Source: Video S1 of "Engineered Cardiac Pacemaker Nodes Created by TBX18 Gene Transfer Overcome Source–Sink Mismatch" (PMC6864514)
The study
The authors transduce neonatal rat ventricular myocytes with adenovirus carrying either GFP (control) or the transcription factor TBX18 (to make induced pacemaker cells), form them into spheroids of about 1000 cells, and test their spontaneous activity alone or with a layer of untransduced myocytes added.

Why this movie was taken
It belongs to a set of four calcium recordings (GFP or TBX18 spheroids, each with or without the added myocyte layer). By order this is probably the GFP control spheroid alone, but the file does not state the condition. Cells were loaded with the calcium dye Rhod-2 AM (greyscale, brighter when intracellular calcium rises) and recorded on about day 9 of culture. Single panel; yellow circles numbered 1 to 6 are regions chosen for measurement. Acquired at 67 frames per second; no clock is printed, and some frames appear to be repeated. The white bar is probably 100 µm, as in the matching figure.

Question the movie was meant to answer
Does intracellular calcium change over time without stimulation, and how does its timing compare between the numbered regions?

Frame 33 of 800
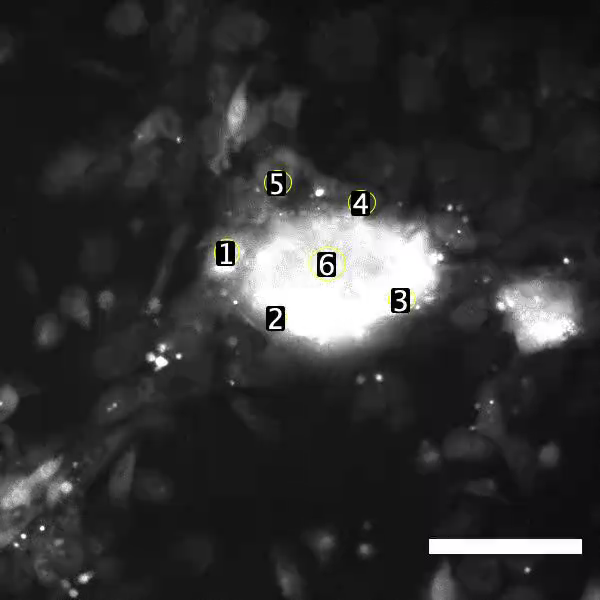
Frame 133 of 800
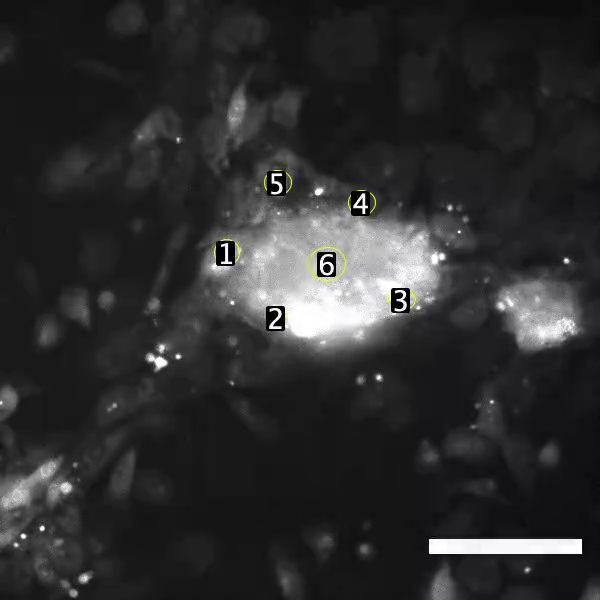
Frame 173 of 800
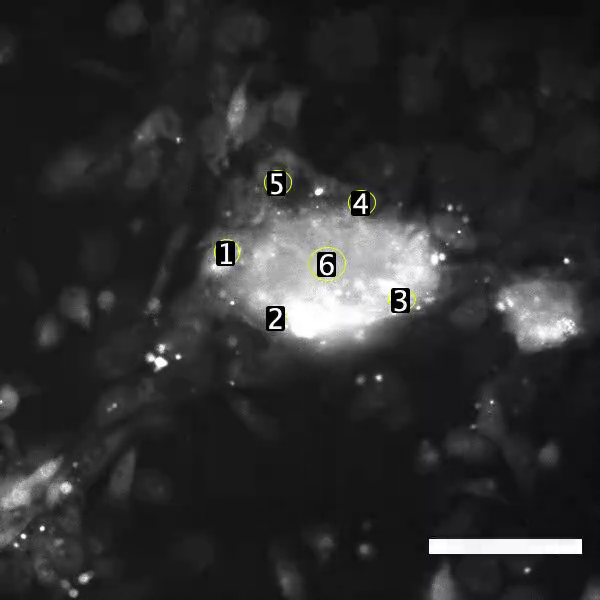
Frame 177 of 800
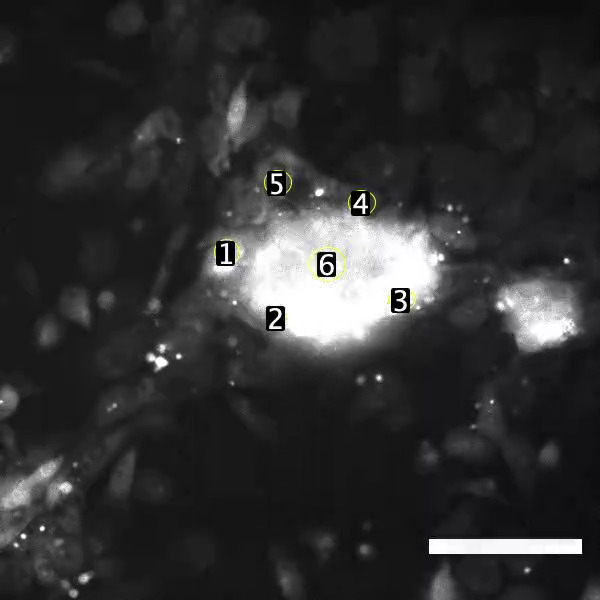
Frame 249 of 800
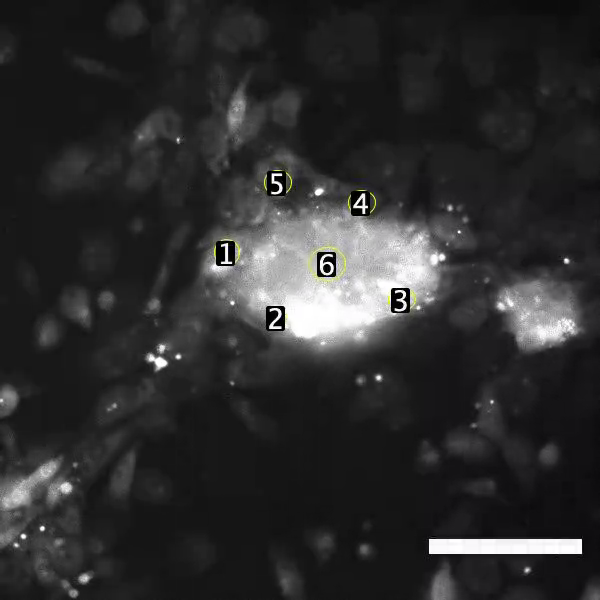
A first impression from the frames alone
A detached-looking cluster fires one-to-one with the spheroid, about 20 to 30 ms later, in all seven beats. Seen: the cluster brightens after the spheroid in every beat. At frames 31, 175, 303, 643 and 751 it is still near rest although the core has already risen, and its own upstroke is then fast, so low signal alone does not explain the lag. Established: dim myofibroblasts or thin myocyte bridges can carry depolarisation slowly between groups of myocytes. Inference: the spheroid paces the cluster through dim connecting cells. That would be a small, accidental source-to-sink test of whether an aggregate can drive outside tissue, which is the purpose of the engineered pacemaker. The pairing is firm. The direction is likely but unproven, because a hidden driver could feed both, and repeated frames limit timing to about 15 to 30 ms.

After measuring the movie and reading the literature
A side cluster beats just after the spheroid
In one recording, a small clump of cells about 40 micrometres from a beating heart-cell spheroid fired once with each of the spheroid's seven beats and about 15 to 30 milliseconds late, most likely because the few cells between them pass the signal slowly, although that link was not tested.

The cause cannot be tested in this movie: nothing was cut, blocked, stained or recorded electrically, and the one spatial test available did not support entry from the spheroid side. What follows is a firm timing observation with an inferred mechanism, from one cluster in one movie.

Across about 40 um of dim cells from the spheroid lies a bright clump. Detected separately, spheroid and clump each fire seven times, paired 7 of 7 while the interval varies from 144 to 108 frames. The clump is behind in 7 of 7 beats. In 5 of 7 it is still at 1-6% of its rise when unclipped spheroid pixels are at 55-88%; in the other two both have started, at 26% and 43% against 88% and 95%. Interpolation gives 1.25-2.0 file frames and a fit about 1.2, with some dependence on the region chosen: roughly 15-30 ms.

The delay is not optical. Pixels of equal amplitude differ sharply, dimmer cells above the spheroid rise on time, the gap shows no more glare than control patches, and another bright aggregate never fires. Peak and decay are alike, so the clump starts late rather than responding slowly.

I favour slow electrical coupling through a few poorly conducting cells, about 60%. The apparent 0.2 cm/s is about fifty times below the paper's value through such spheroids; non-myocytes ring its attached spheroids in Fig. 1c; and published delays across fibroblasts run from about 1-2 ms for one cell to 11 ms for two and 102 ms for a whole spheroid. A short extension of the spheroid brightens with it and shortens the silent gap to about 17 um.

Against this, the clump's two sides start together and its far side is further on at the next sample in 7 of 7 beats. A hidden driver of both therefore stays possible. In 3 of 7 beats contraction has begun at the first sample, so a mechanical tug is not excluded, though the gap cells barely move sideways.

No other opened movie has an isolated clump (0 of 3). The paper shows this one in Fig. 4h without a region or comment. Delayed one-to-one firing across non-myocytes is already known (PMC3123623, PMC5929561). What remains is one further, accidental example.

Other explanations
(1) Hidden common driver, or a route outside the focal plane or field: about 20%. For: entry into the cluster is unresolved, its far side rises faster in 7 of 7 beats, and the spindle cell fits as starting no later than the core, so the core is not shown to be the first site. Against: no other leading site is visible. (2) Mechanical triggering by the spheroid's contraction: about 12%. For: debris left of the spheroid is already displaced about 0.3 px at the first sample in 3 of 7 beats (31, 419, 527), and spheroids can synchronise mechanically under a shared plate. Against: the gap cells move about 0.06 px horizontally though up to 0.2 px vertically, the plate is rigid plastic, and the same displacement goes with cluster rises of 0.06, 0.26 and 0.43. (3) Nanotubes or another thin electrical process: about 5%, not distinguishable here. (4) Imaging artefact (clipping, glare, codec, repeated frames): under 3%, by the controls in checks. (5) Chance pairing: negligible for 7 of 7 over varying intervals.

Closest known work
Nearest: PMC3123623 (opened). Neonatal myocytes linked only by fibroblasts fire one to one with delays of 0.67-2.2 ms (one fibroblast) and 11 ms (two). Same: paired firing with a delay across non-myocytes. Differs: designed single-cell chains, voltage-type recording, bridge identified. PMC5929561 (opened): action potentials cross a fibroblast spheroid between myocyte spheroids with a 102 ms delay against 5.9 ms for a myocyte spheroid; 9 of 35 failed. Same: delayed aggregate-to-aggregate conduction. Differs: fused, stimulated, bridge known. PMC8313529 (opened): two separate cardiac spheroids synchronise mechanically; this is the mechanical rival. It cites Ypey 1979 (paired heart-cell aggregates) and Gaudesius 2003 (fibroblast coupling over distance), not opened. PMC6864514 (source, opened). What is left as new: only that a small satellite beside a GFP control spheroid in this paper shows such a delay in one movie.

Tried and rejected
Clipped core exaggerating the lag: rejected by never-clipped and amplitude-matched pixels. Entry of the signal on the near side of the cluster: tested, not supported. Gap as a whole carrying a calcium transient: average change no larger than control patches, although local blocks rise 4-10 levels at the spheroid's extension and at a bright dot. The block z-scores in a check flag many blocks, even slightly changed ones, because the null is too narrow; I do not use them. The spheroid's lower rim also rises late (half-rise 0.3-1.3 frames after the reference sample), so part of the spheroid may lag too; it overlies clipped tissue and glare, so not interpreted. Spindle cell leading the core: its early signal in 2-3 beats is 0.06-0.07 of amplitude, near noise. Lag shortening as beats quicken: seen over six beats, reversed in the seventh, not claimed. Motion as the cause of the cluster signal: about 0.4 px, too small for a 24-37 level rise.

